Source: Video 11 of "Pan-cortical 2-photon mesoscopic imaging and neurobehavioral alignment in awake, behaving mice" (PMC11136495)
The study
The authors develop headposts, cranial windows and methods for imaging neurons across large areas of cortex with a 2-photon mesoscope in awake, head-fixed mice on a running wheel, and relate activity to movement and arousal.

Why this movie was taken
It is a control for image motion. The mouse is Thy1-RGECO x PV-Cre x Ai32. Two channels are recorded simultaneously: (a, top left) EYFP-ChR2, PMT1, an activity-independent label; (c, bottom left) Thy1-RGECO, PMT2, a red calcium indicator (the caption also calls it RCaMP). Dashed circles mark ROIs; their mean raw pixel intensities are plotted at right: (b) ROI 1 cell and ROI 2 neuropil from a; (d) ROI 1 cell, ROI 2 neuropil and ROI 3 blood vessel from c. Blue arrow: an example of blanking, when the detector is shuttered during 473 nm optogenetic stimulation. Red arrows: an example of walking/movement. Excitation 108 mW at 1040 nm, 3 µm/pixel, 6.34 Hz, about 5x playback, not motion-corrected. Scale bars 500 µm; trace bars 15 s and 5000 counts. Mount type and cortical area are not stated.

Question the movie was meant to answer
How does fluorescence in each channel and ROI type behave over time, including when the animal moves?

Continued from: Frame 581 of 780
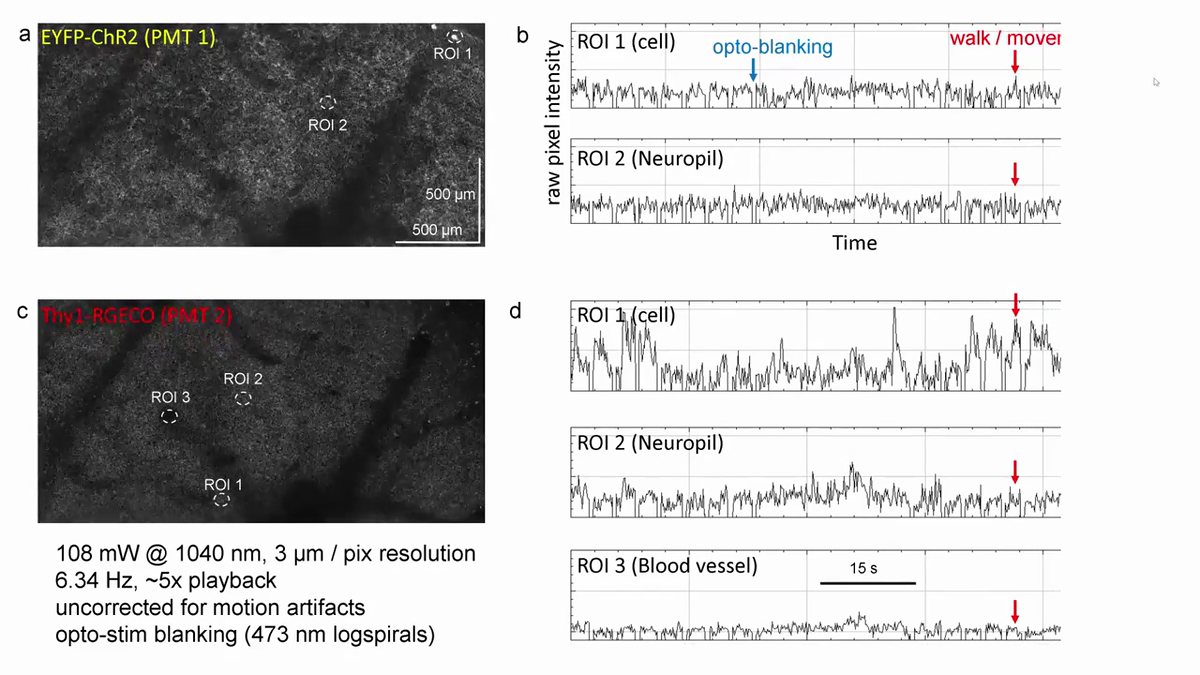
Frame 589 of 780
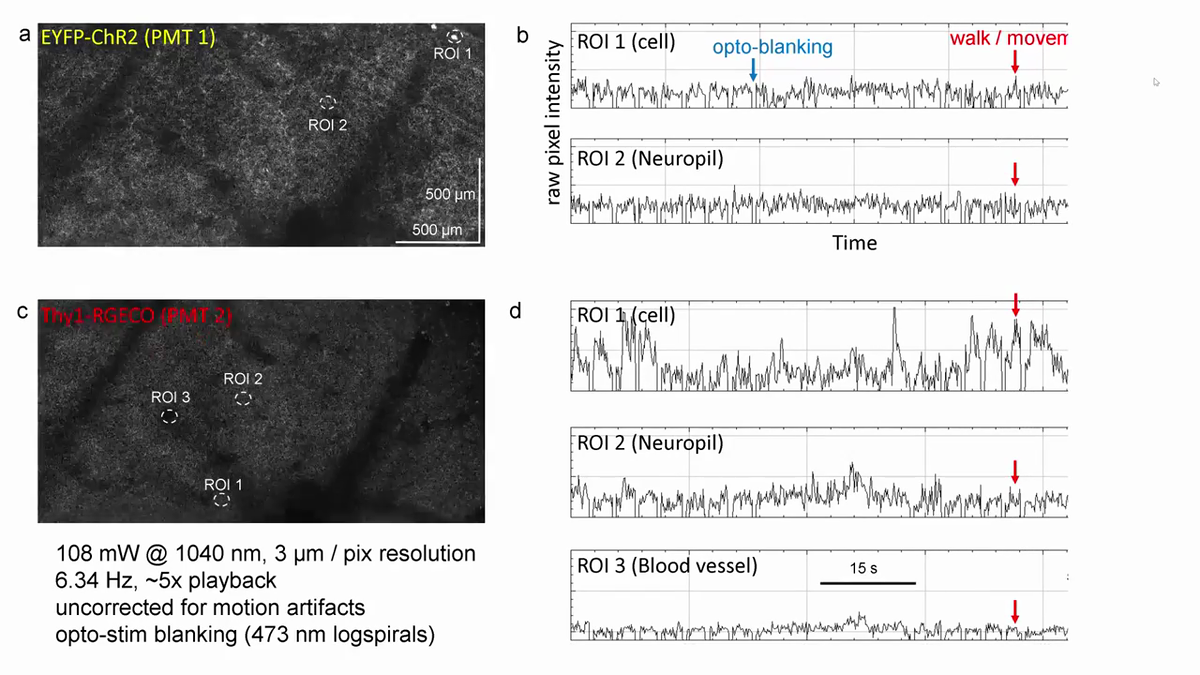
The parvalbumin interneurons have probably received another light pulse at the end of the RGECO cell's active spell. Both labels go black across the field and regain their texture within about a second, as blanking predicts. The traces now run between one and two seconds behind the images, so the second of trace just added comes from before this pulse: the cell was already falling toward its low range, and GABA released by the pulse cannot explain that decline. Whether the cell is now quieted or climbs again, as after recent pulses, is not yet drawn.

Just after the darkness RGECO is 7 to 9% below its usual level across the field, while EYFP is within 1% of normal. The network as a whole is therefore probably quieter, though RGECO was already low just before the pulse, so inhibition is only one possible cause. The vessel shadows return in place, giving no sign of lasting displacement.

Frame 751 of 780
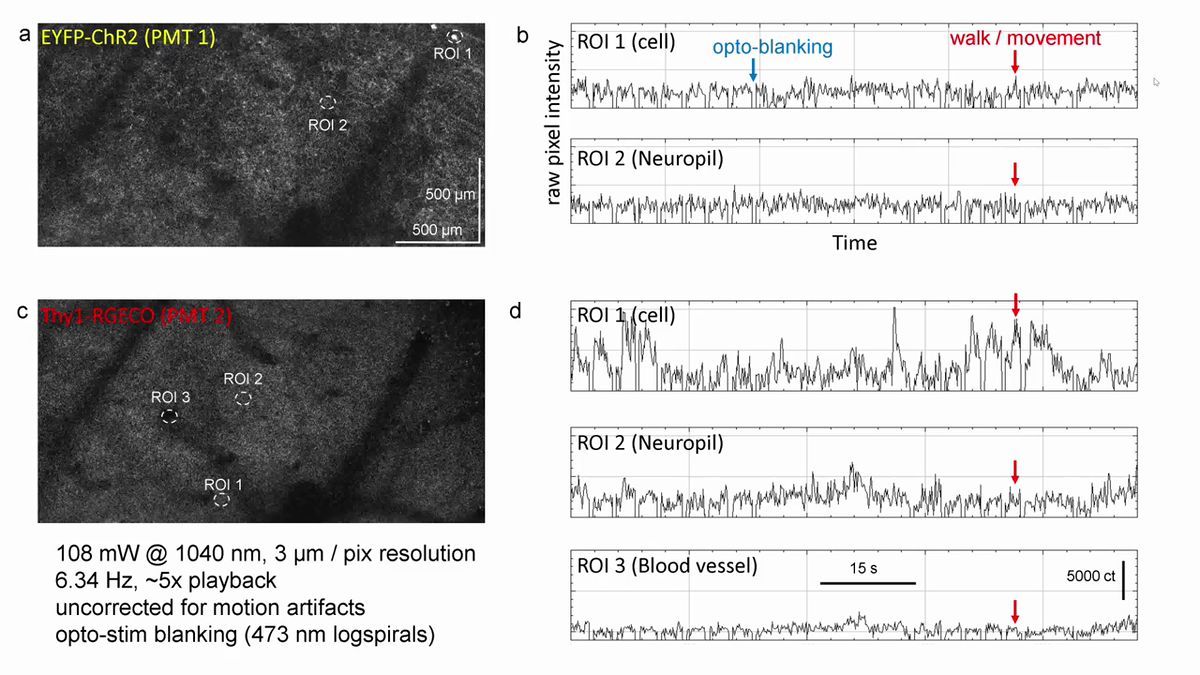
The RGECO cell leaves its active spell and settles near its low range, probably because its spiking has waned. The last light pulse interrupts the end of this decline and is not followed by a strong burst: the cell makes only two modest transients, about four and five seconds later. This again argues against a fixed rebound from parvalbumin-cell inhibition, and since the cell was already falling, it does not show suppression either.

The pyramidal network recovers from a quiet spell and becomes more active. RGECO starts some 7% low across the field, then drifts up with short peaks of 10 to 15% above normal, while EYFP changes by 1 to 2% at most. Neuropil follows the same course. The cell's second transient falls together with one of these peaks, and it lifts again at the very end, so it is partly in step with the network here. The vessel rises slightly alongside, fitting out-of-focus neuropil light, though a small focal or vessel-diameter change remains possible.

The vessel shadows hold position until the images stop changing, when the recording has run out and the traces are still being finished; later stills add no evidence. The cell's large, seconds-long changes are probably mostly calcium, but one marked movement cannot exclude small axial shifts or separate arousal from locomotion.

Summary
Parvalbumin interneurons carry light-gated EYFP-ChR2, and other work shows that their GABA restrains pyramidal cells. Thy1-RGECO reports calcium, mostly in pyramidal cells. Times here are estimated from the 15 s trace bar; the record lasts about 90 s and contains 15 blankings.

The RGECO cell probably fired strong bursts during the first 13 s, between light periods. It then stayed quiet or modestly active, including after several later pulses. After the marked blanking (about 29 s) came some 25 s without stimulation, yet the cell made a clear transient near 33 s and a sharp burst near 51 s, so it does not need release from inhibition to fire. Neuropil peaked separately near 44 s, and RGECO then rose by roughly 10% across the whole field with EYFP unchanged, so this was probably a widespread rise in pyramidal activity. From about 62 to 77 s the cell was repeatedly active, around the movement mark at about 70 s, while the field stayed nearly flat; then it quietened. RGECO neuropil and the field drifted up from about 82 s. Blanking hid responses during the light itself, and the light's log-spiral targets are not shown.

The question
The movie answers this partly. EYFP cell and neuropil stay near constant levels, broken by blanking and short flickers. The RGECO cell varies most, its neuropil less, and the vessel least, with small slow rises beside neuropil (frames 409, 751). Movement leaves a small trace: about a second before the mark the tissue shifts briefly by 3 to 4 µm, the largest shift in the record, and EYFP then dims by up to 2% for several seconds (frames 533, 581). No large shared jump appears, so motion is probably a minor contributor to the cell's much larger changes. In another movie of the study, with a walking trace, a vessel ROI also stayed nearly flat through several walking bouts while cells varied. One marked movement, no speed trace, blanking close by and differently placed ROIs prevent a firm test of axial motion, or separation of motion from arousal-related firing. The images end at about frame 651, before the traces are fully drawn.

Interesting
1. *The cell and the network dissociate.* RGECO rises field-wide near 44 s with the cell only moderately active; the cell bursts alone near 51 s and during its later active spell. Its first strong burst, by contrast, came with a field-wide rise of about 5%. The cell may follow inputs unlike the local average. Fairly sure of the dissociation, but it is one cell. Test by imaging many cells with neuropil subtraction and a static red label.

2. *The cell's active spell begins about 7 s before the movement mark, and about 6 s before the tissue shift.* Rising arousal might precede walking, as cholinergic and noradrenergic input does in other mice (PMC5105162), but chance, light pulses or unmarked earlier movement could explain it. Low confidence. Test by aligning many walking onsets with pupil and wheel signals, without stimulation.

3. *Responses after light pulses vary.* Some pulses precede climbs, others near silence, so there is no fixed rebound. In anaesthetised visual cortex, rebound after parvalbumin-cell stimulation is also highly variable and grows with afferent drive (PMC12369306). RGECO neuropil restarts slightly lower after almost every pulse, which would suit inhibition, but the vessel ROI dips too and the field average does not clearly follow, so detector recovery is not excluded. Fairly sure of the variability, unsure of the cause. Test with randomised pulses and sham blanking, recording pyramidal spikes electrically to see the period the shutter hides, and including opsin-negative mice.

